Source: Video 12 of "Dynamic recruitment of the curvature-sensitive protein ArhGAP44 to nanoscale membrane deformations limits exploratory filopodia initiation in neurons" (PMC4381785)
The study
The authors use cultured primary rat hippocampal neurons to ask what controls the start of exploratory filopodia, the thin, dynamic, actin-containing protrusions that dendrites use to sample their surroundings. They combine live fluorescence imaging, electron microscopy and changes in the level of an actin-regulating protein.

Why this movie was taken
It is part of the basic description of actin in dendrites; no drug or knockdown is mentioned for it. Neurons were transfected with f-tractin, a marker for filamentous actin (red), and a cytosolic reference that fills the cell (green); where the two overlap the overlay looks yellow to orange. The single panel shows branching neurites. Small white boxes were added by the authors to mark sites of interest. Imaging in the study was by spinning disc confocal microscopy. Frames are 5 s apart, with a printed clock running from 0 to 145 s. There is a white scale bar, but its length is not stated.

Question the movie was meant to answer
How is filamentous actin distributed along dendrites over time, and how, if at all, does this relate to where and when filopodia appear?

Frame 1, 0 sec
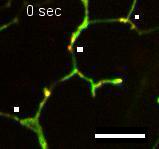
These are the fine branches of a cultured hippocampal neuron, each a membrane tube filled with cytosol and supported by microtubules and actin. Actin filaments turn over within seconds to minutes: new subunits add mainly at barbed ends facing the membrane while older filaments disassemble. When a local patch of filaments pushes the membrane outward, a filopodium can emerge. In other work, dendritic filopodia hold branched filaments of mixed polarity rather than a tight parallel bundle, with Arp2/3 and formins as nucleators (PMC9998662); neither is labelled here. F-tractin reports filamentous actin, and the cytosolic marker reports local volume, so f-tractin that is high relative to cytosol means real enrichment rather than just a thicker neurite. The movie asks whether such patches stay put, move or come and go, and whether filopodia start from them.

At the outset, F-actin is already unevenly distributed. The most actin-rich spot for its volume is a small patch on the side of the thin neurite at the central marked site, just past a thick, cytosol-rich stretch. Other enrichments sit at the upper marked junction and in a swelling along the lower neurite, which already bears a short side lobe. The rounded end of the short side branch is bright mostly because it holds much cytosol, with some f-tractin excess only at its outer edge. The third marked site, near a broad triangular branch point, has no obvious patch yet. One frame cannot show which patches are growing, travelling or about to protrude.

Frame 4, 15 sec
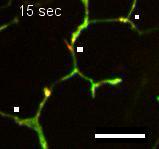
The neuron launches a filopodium from the actin patch at the central marked site, so here the enrichment came before the protrusion. For the first 10 s the patch stays put on the side of the neurite, only beginning to bulge outward. By 15 s a thin spike slants away from it, most of its length gained within one 5 s interval. F-tractin dominates the spike, with little cytosolic signal, as expected of a narrow membrane sleeve filled with filaments.

Probably enough barbed ends in the patch turned toward one point of the membrane to push it out together. This need not mean a tight parallel bundle, since dendritic filopodia in other work hold branched filaments of mixed polarity (PMC9998662). A short filopodium already present and tilting into the focal plane could look similar, though the earlier bulge favours outgrowth.

Enrichment alone does not seem sufficient: the patches at the upper junction and in the lower swelling persist without launching a spike. At the third marked site, the triangular branch point's outer corner draws out slightly along its neurite, but no filopodium is evident.

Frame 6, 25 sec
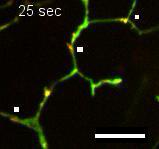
The neuron pulls the new filopodium back while keeping the actin patch at its base. The spike shortens by 20 s and is a stub by 25 s, yet f-tractin stays high relative to cytosol at its root. Tip assembly has probably slowed below the combined rate of retrograde flow and filament disassembly, although a spike tilting out of focus would also look shorter. The persistent patch could support another attempt.

Beside it, on the flank of the thick, cytosol-rich stretch, a second small enrichment appears by 20 s and forms a slight bump by 25 s, with no spike yet.

At the third marked site, an F-actin patch now stands out at the branch point's outer corner and shifts outward along the neurite. This could be directional filament assembly and disassembly, or transport of an existing cluster; f-tractin cannot separate them. Enrichment at the upper junction gathers closer to the fork without protruding, so patches can relocate as well as stay put.

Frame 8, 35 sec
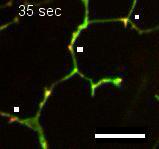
The neuron now starts protrusions at the other two marked sites, each from a patch already enriched in F-actin. At the upper junction, the patch that gathered at the fork by 25 s bulges by 30 s and becomes a short pointed spike by 35 s, with f-tractin high relative to cytosol along it. That qualifies the earlier contrast: this patch was not inert, only slower to protrude, perhaps waiting for its filaments to concentrate or reorganise.

At the third site, the patch moves farther out along the neurite, then swells from its side by 30 s. By 35 s it is a compact, strongly F-actin-enriched nub with little cytosol, probably an early filopodium.

The central filopodium is resorbed to a small patch, while the neighbouring enrichment loses its f-tractin excess without forming a spike. The lower swelling also stays enriched; its side lobe thins to a short prong that does not lengthen. Patches therefore precede these outgrowths but do not guarantee one.

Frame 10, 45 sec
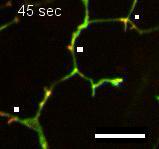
The neuron lengthens the two newer filopodia while keeping much of their actin near the base. At the upper junction, the spike extends and thins by 40 s and by 45 s is a slender, dim process about a sixth of the scale bar long. The strongest f-tractin stays at its root and spreads a little back along the parent neurite. Probably a few filaments now sustain the tip while a broader network remains at the base, although a thin spike also looks dim because it holds little material.

On the neurite just past this fork, f-tractin also rises relative to cytosol and a small pointed spur forms by 45 s, so an actin gain accompanies outgrowth at a site the authors did not mark.

At the third site, the nub draws out into a short finger angled away from the neurite, still rich in f-tractin with little cytosol, which supports its reading as an early filopodium. F-actin also increases farther out along that neurite, so some actin may be moving on or assembling anew.

The central patch, left after the first filopodium was resorbed, bulges outward again by 45 s. This suggests the same site may be reused, but no second spike is evident yet.

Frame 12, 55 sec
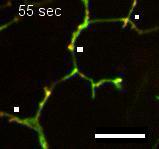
The neuron rebuilds the central patch as a broad bulge rather than a second spike, while the other two filopodia take different courses. At the central site, f-tractin becomes compact and strong by 50 s; by 55 s more cytosol fills the bulge's base, leaving the f-tractin excess on its outer edge. Actin has probably reassembled there without being organised into a protruding core.

At the upper junction, the slender spike swings toward the parent neurite and becomes shorter, thicker and richer in f-tractin, as the enrichment along that neurite fades. Actin may have been redistributed into the shaft, or lost from one place and assembled in the other. At the third site, the finger persists but loses some f-tractin, so filament loss probably now exceeds assembly.

Two unmarked stretches start to gain F-actin without protruding: the neurite just above the thick stretch and the outer part of the upper branch that meets the fork. In each, f-tractin rises about 1.5-fold in 10 s while cytosol barely changes, so this is real enrichment.

At the end of the short side branch, a process extends with plenty of cytosol and little relative f-tractin. Not every protrusion here, then, follows a visible local actin excess.

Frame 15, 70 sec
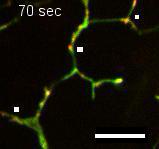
The neuron withdraws protrusions while keeping or rebuilding actin patches at their bases. At the upper junction, the shortened spike is a stub by 60 s and nearly absorbed by 70 s, leaving f-tractin concentrated at the fork and spreading again along the parent neurite. As after the first filopodium, retraction spares the basal patch; filaments drawn back from the shaft may feed it, though local assembly would look the same. At the third site, the finger persists to 65 s, then lies closer to the neurite and looks shorter.

The central bulge shrinks without producing a spike. Its f-tractin excess dips at 60 s, then becomes compact and strong by 70 s as cytosol leaves, so actin has probably reassembled or condensed there. F-tractin also rises along the nearby flank of the thick stretch, and stays raised above that stretch and in the outer upper branch, again without a filopodium.

The actin-poor process on the side branch fades by 60 s and is almost gone by 70 s, while the branch tip stays bright. It probably retracted, although movement out of focus is possible.

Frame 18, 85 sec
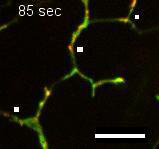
The neuron enters a quieter phase, with no new long filopodium and the actin reserves at the marked sites behaving differently. At the upper junction, the last of the stub is absorbed by 85 s. The fork's patch loses much of its f-tractin excess and flattens along the parent neurite, so retraction spares a basal patch only for a while; disassembly or spreading along the shaft could explain this. In the outer part of the adjoining branch, F-actin keeps building, to about three times its level before 50 s. Cytosol rises there too, but less, so this stretch is both thickening and gaining filaments, without a filopodium.

The central patch stays anchored but becomes smaller and more pointed, with some f-tractin extending into the adjacent thin neurite. Its persistence without a second spike again suggests that filament organisation, not just amount, limits protrusion.

At the third site, the finger is no longer distinct. Its f-tractin draws back toward the branch point by 75 to 80 s, where a tiny point appears at 85 s, too brief to call a filopodium. The enrichment farther out on that neurite shifts a little inward as well. Retrograde actin movement or local loss and gain could produce this. The short side branch's rounded tip tapers by 80 s and edges forward by 85 s with more f-tractin at its end, perhaps renewed actin assembly there.

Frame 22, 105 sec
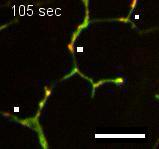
The neuron rebuilds actin patches without launching any long filopodium. At the central site, the small pointed patch first stretches along the neurite, then rounds up by 95 s and is larger and strongly f-tractin-enriched by 105 s. The f-tractin excess at the adjoining end of the thick stretch dips by 90 to 95 s but is back by 105 s while the patch is still growing, so a simple transfer from there is unlikely and local assembly is the better guess. The site keeps recharging after its first filopodium, but accumulation alone still does not produce a second.

At the third site, the tiny point beside the branch point disappears. The enrichment farther out becomes a compact F-actin patch, beyond the base of the former finger rather than at it, and stays in place. The upper junction's patch stays flattened along the parent neurite and does not protrude. F-actin in the outer part of the adjoining branch peaks by 100 s, also without a filopodium.

The short side branch's tapered tip becomes blunt by 90 s and rounds up by 95 s, ending slightly shorter, so its advance was brief. F-tractin remains at its outer edge, which shows that even actin at a tip need not sustain extension.

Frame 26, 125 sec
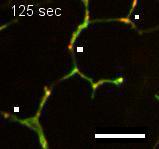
The neuron again recharges F-actin at the upper junction without launching a filopodium. The flattened patch changes little until 115 s, then f-tractin rises sharply relative to cytosol by 120 s and fills a continuous stretch of the parent neurite beside the fork by 125 s. Such a fast rise probably reflects new filament assembly, although filaments gathering from nearby could contribute. Enrichment preceded the earlier spike here, but this time no outgrowth has followed.

The central patch contracts by 110 s, then stays small, anchored and strongly F-actin-enriched, so its growth by 105 s was not a prelude to protrusion. At the third site, the patch condenses from an elongated streak into a rounded spot by 115 s and persists, with more cytosolic signal by 125 s; local swelling may now accompany the actin. The bead nearer the branch point on the lower neurite flattens into the shaft by 125 s, while the actin-rich swelling farther along remains.

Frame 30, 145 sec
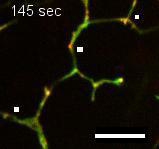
The neuron turns the recharged patch at the upper junction into a short protrusion, so the enrichment again preceded outgrowth, after a delay of 10 to 15 s. A small nub emerges from the patch's side by 135 s and is clearest at 140 s, about a third as long as the earlier spike. By 145 s the f-tractin excess has fallen in the patch, the nub and the adjoining upper branch, without a long spike forming. Filaments probably pushed the membrane locally, but growth was not sustained; disassembly or dispersal could explain the loss.

At the third site, the rounded patch also puts out a small nub from the neurite's side by 130 s, which is still there at 145 s. Cytosol enters it and the f-tractin excess falls, so here too an actin patch came before a protrusion, but a stubby one rather than a filopodium.

The central patch broadens briefly at 130 s, then compacts again, still strongly F-actin-enriched and without a second spike. F-actin also rises again just above the thick stretch. A thin twig near the short side branch lengthens by about a tenth of the scale bar with no f-tractin excess.

Across the movie, patches can persist, shift or re-form. They precede the marked protrusions, but they neither guarantee outgrowth nor visibly precede every extension.

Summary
The neuron keeps filamentous actin in local patches along its thin neurites, and some patches push out short-lived filopodia. At 0 s, f-tractin is already high relative to cytosol at the central site, the upper junction and the lower swelling. The central patch bulges, launches a spike by 15 s and takes it back by 25-35 s. The upper-junction patch gathers at the fork, forms a spike by 35 s that is slender and longest by 45 s, and absorbs it by 70-85 s. At the third site, a patch appears by 20-25 s, shifts outward and forms a nub by 35 s, then a finger lasting to 65 s; its F-actin then draws back toward the branch point. Later the neuron mostly rebuilds patches: the central one stays enriched without a second spike, the upper one recharges at 120-125 s and makes only a nub at 135-140 s, and a patch farther out at the third site makes a stubby nub at 130-145 s. Barbed-end assembly probably drives outgrowth, and slower assembly with retrograde flow and disassembly drives withdrawal, but none of these was measured.

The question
Partly. F-actin is patchy rather than uniform, and patches stay anchored, shift along neurites, fade or re-form within seconds to tens of seconds. Enrichment precedes the protrusions at all three marked sites: centrally at 0-15 s, at the other two by 25-35 s, again at the upper junction at 120-140 s and at the third site by 130 s. Enrichment therefore helps predict where a filopodium appears, but poorly when, and it is not sufficient. The central patch after 35 s launches no evident second spike, the lower swelling keeps only a short prong that does not lengthen, and the stretches that gain F-actin from about 50 s, above the thick neurite and in the upper branch, do not protrude. The side-branch process at 55 s shows little prior excess. The cytosolic signal falls by about a fifth over the movie while f-tractin holds steady, so the ratio drifts up by about a third everywhere and only changes beyond that drift count as local. The marked sites were selected by the authors, events are few, and correlation cannot show that patches cause filopodia. In axons, other work describes transient actin patches as platforms from which only some filopodia emerge (PMC8899016), which fits this picture.

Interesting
1. The central patch outlives its filopodium by about two minutes, while its size and shape keep changing. It could be a stable nucleation site with turning-over filaments, limited by elongation or filament organisation. Persistence is clear; the mechanism is a guess. Photobleaching actin there would test turnover, and imaging Arp2/3, formins and Ena/VASP proteins such as EVL, which drives dendritic filopodia at their tips (PMC9998662), would test the limit. Fascin is worth adding because its presence in dendritic filopodia is disputed (PMC13590087).

2. The third-site patch shifts outward before protruding (20-35 s), and F-actin moves back toward the branch point after the finger is lost (65-80 s). This could be a small travelling zone of assembly or a moving cluster. I am moderately sure of both shifts. Photoactivated actin would stay behind in the first case and travel along in the second.

3. The side-branch process at 55 s is rich in cytosol but poor in relative f-tractin, and almost gone by 70 s. Microtubules or cytoplasmic pressure might contribute, or its filaments may be too sparse to detect; I am unsure, and focus changes could mislead. Volume imaging with membrane and microtubule-tip markers, plus low-dose latrunculin, would help.

